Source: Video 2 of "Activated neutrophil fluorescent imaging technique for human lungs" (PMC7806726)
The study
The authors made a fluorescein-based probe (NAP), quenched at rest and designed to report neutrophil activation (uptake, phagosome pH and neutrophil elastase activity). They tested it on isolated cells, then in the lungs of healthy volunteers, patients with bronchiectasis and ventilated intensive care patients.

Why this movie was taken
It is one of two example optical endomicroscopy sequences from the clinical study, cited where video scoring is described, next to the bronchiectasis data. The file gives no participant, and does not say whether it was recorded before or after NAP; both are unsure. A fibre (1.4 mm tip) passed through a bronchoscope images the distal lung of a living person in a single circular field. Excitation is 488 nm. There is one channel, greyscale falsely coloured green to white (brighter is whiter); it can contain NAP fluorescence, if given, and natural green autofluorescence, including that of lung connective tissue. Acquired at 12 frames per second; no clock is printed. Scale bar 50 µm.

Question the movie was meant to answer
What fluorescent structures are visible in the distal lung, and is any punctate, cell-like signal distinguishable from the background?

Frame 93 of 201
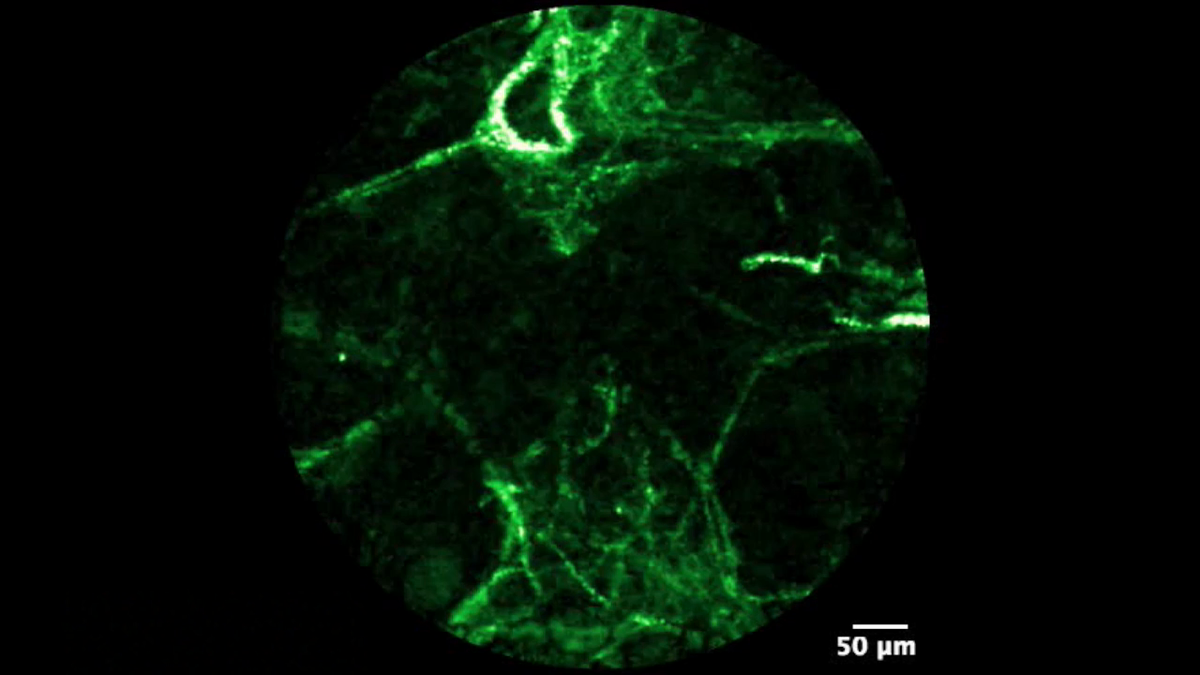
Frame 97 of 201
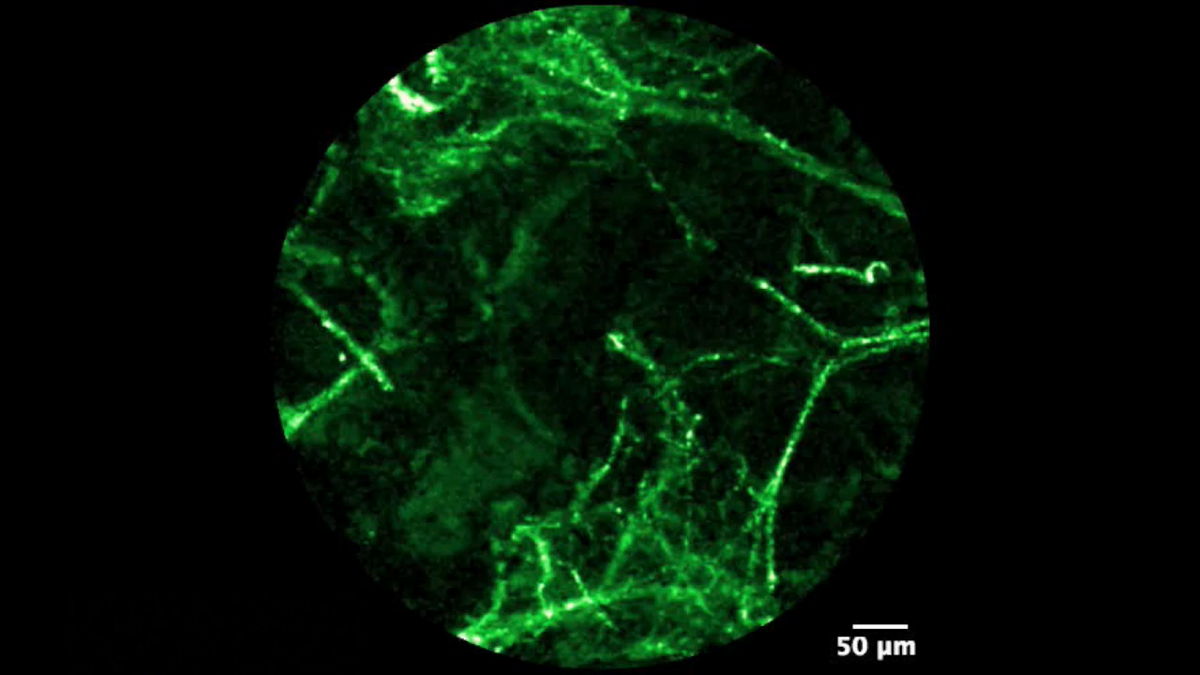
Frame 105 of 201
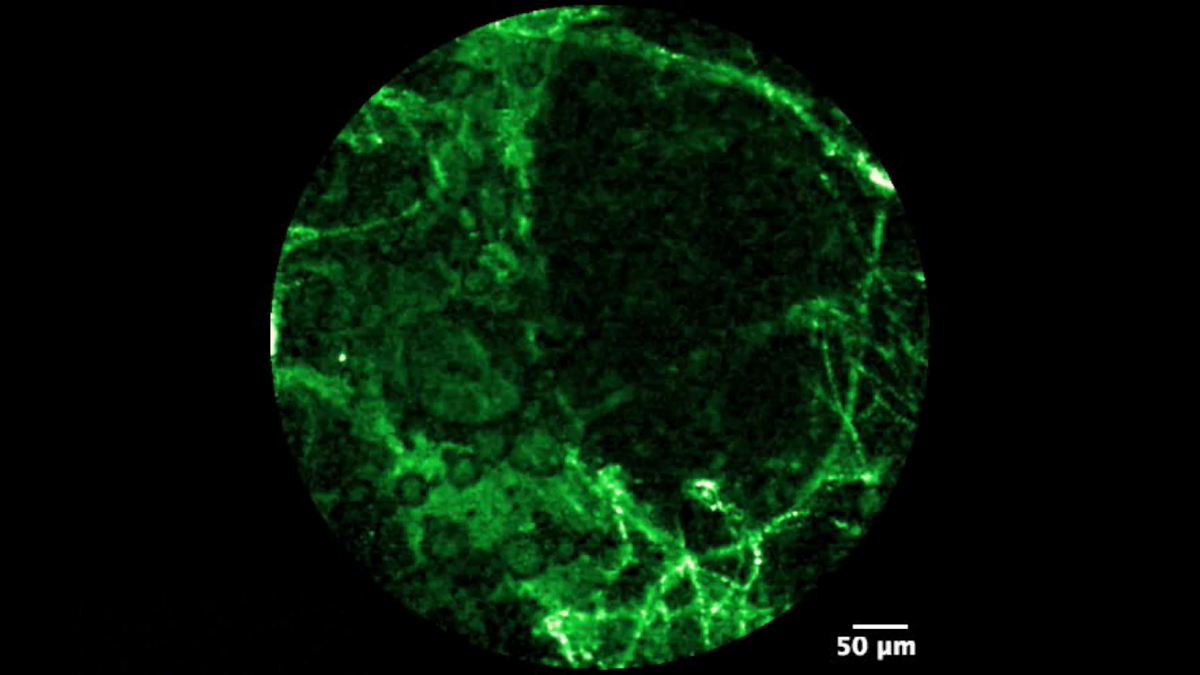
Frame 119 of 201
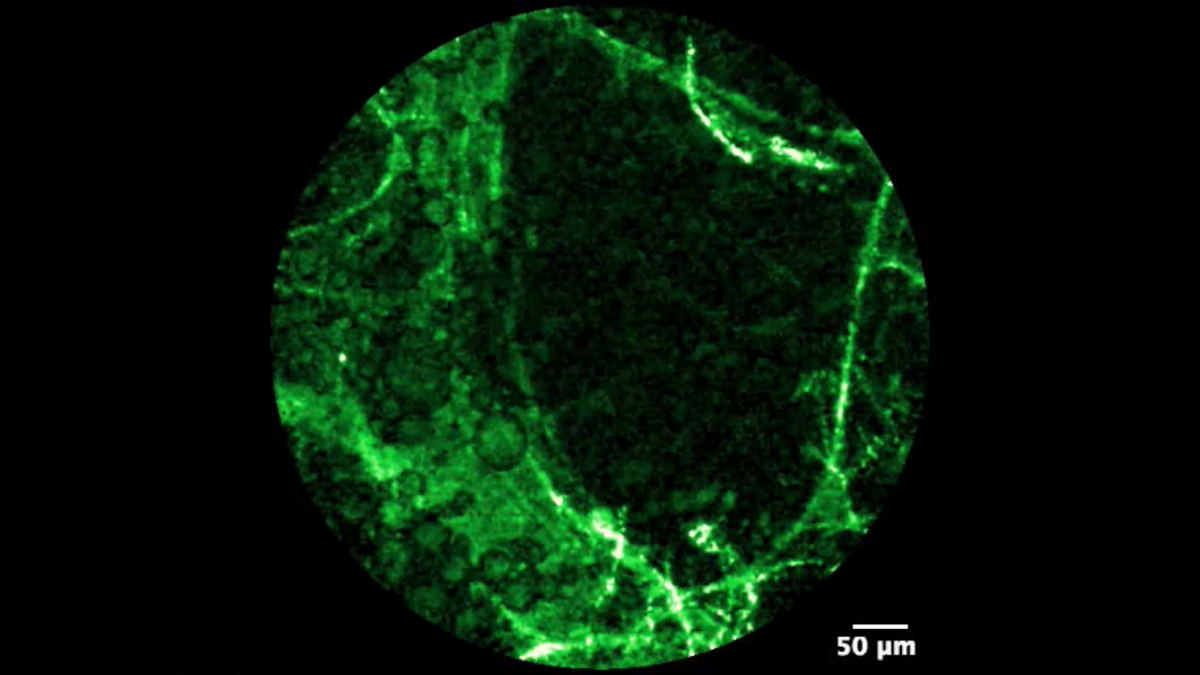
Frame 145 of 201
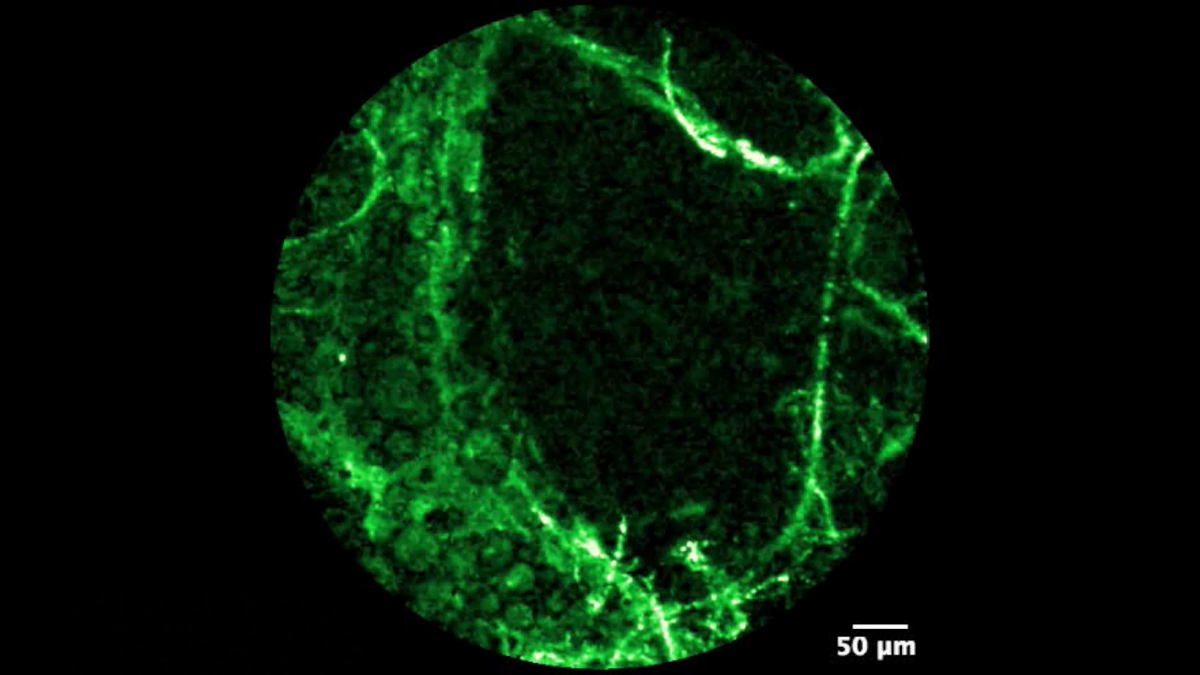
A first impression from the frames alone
Foam-like packing of dark-rimmed round profiles across a wide size range. Seen: many round profiles, roughly 15 to over 100 µm wide, pack the haze. Many are filled nearly as brightly as their surroundings and outlined by a dark ring. Established: neutrophils are far smaller than most of these, and alveolar macrophages could match only the smaller ones. Inference: the size range favours bubbles or droplets in lining liquid, but a bright interior is odd for air in a thin section. A fluorescent film over each bubble, liquid droplets, or a mixture of bubbles and macrophages could explain it. If it is foam, the lining liquid was being aerated or contained stabilising surfactant or protein.

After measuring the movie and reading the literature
Air bubbles in fluid left by probe instillation
At least three dark-rimmed, bright-centred circles beside the airspace are real, and they are most likely ordinary air bubbles in glowing fluid after the probe was put into the lung, a sight the same paper already labels in its still pictures.

What counts against the finding comes first. No automatic count of rings in the haze beats chance. Two detectors failed. A stricter one looked clean when controls were sampled at 60 positions per field, but scanning every position found 1, 3 and 3 strong hits in the haze against about 2.6 expected from scrambled images, and 7 in a fibre-rich field of the same movie, with scores as high as 2.03. So 'many', 'packing', the size range and the >100 µm end are by eye only; an 89 µm profile hardly has a rim.

What remains is narrower. Three distinct rings, 31-57 µm across, are closed, dark-rimmed and as bright inside as outside, and can be followed through independent frames as they drift with tissue while a fibre defect stays still. Two keep their size; one widens by about a quarter. Looking at each hit, the control hits from frames 49-71 are gaps between bright fibres, whereas the haze hits are true rings; that look was unblinded and came after the scan. Scores of the best haze hits exceed all 12 scrambled images (maximum 1.74). Video 3 gave nothing convincing.

The best reading is air bubbles in fluorescent fluid. The supplement says Video 2 is a bronchiectasis patient after the probe, in a control segment. The probe comes as 80 µg in 5 mL and was delivered to volunteers by catheter. The authors label fluorescent bubbles straight after instillation in volunteers and use them to confirm the tip is in a dosed segment (Fig. S6B), and label a bubble in a jaundiced ventilated patient before the probe (Fig. 5 MV3). A filled, dark-rimmed circle after the probe in MV2 is similar by eye. 

Cause and gas content are not tested. That a bubble darkens at its edge and passes light at its centre is inference; rim width did not scale cleanly with size, and the paper's labelled bubbles are mostly dim inside. Droplets remain possible, and small profiles could be cells. Unusual surfactant or protein is not needed, since instilled fluid in an aerated space is enough, but native foam cannot be excluded without this segment imaged before the probe.

The nearest paper opened is the source itself; PMC13294411 separately reports alveolar fluid with air bubbles. What is left as new is only the appearance of three rings in one patient's movie. The finding is real in part, ordinary, and of low interest.

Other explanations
1. Liquid, mucus or lipid droplets with an unstained rim: about 11%. For: filled interiors, and stable size in 2 of 3. Against: nothing independent points to lipid; one channel cannot exclude it. 2. Alveolar macrophages or other cells: about 3% for the 3 tracked rings (31-57 µm is large; lavage macrophages from an IPF patient showed no intracellular NAP signal, Fig. S2 text); quite possible for some profiles below 25 µm, untested. 3. Cut walls or capillaries: about 3%. Fibres and walls here are bright, but gaps between them do score as rings. 4. Noise or display artefact for the 3 tracked rings: about 3%. They recur in independent frames and move while the fixed fibre defect stays, but hit counts are at chance level, so this rival is strong for the remaining, weaker profiles.

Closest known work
PMC7806726 (source, opened): nearest. Same probe and platform; bubbles labelled in Fig. S6B and Fig. 5 MV3; differs in participants and mostly dim interiors. PMC13294411 (opened, passages): endomicroscopy in ventilated patients, panel 3c 'alveolar filling with fluid and air bubbles'; same reading, different disease, image not seen. PMC10530652 and PMC7485201 (opened, passages): probe instillation with endomicroscopy; returned passages mention no bubbles. Others as abstracts only. Left as new: only the appearance (dark rim, centre as bright as outside) of 3 rings in one bronchiectasis movie after NAP, which is a description, not a new phenomenon.

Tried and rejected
Two automatic detectors at chance. Strict test with 60 random control positions rejected after an exhaustive scan found equal-scoring hits in fibre meshes. Two hand-picked rings (426,535 and 470,400) failed the strict test at 125-133; the second reached only 1.48 at 135-147. Rim scaling inconclusive. Coarsening/merging: none noticed in 3 rings over about 1-1.5 s, and A widened; too short and few to judge foam stability. One run returned nothing.

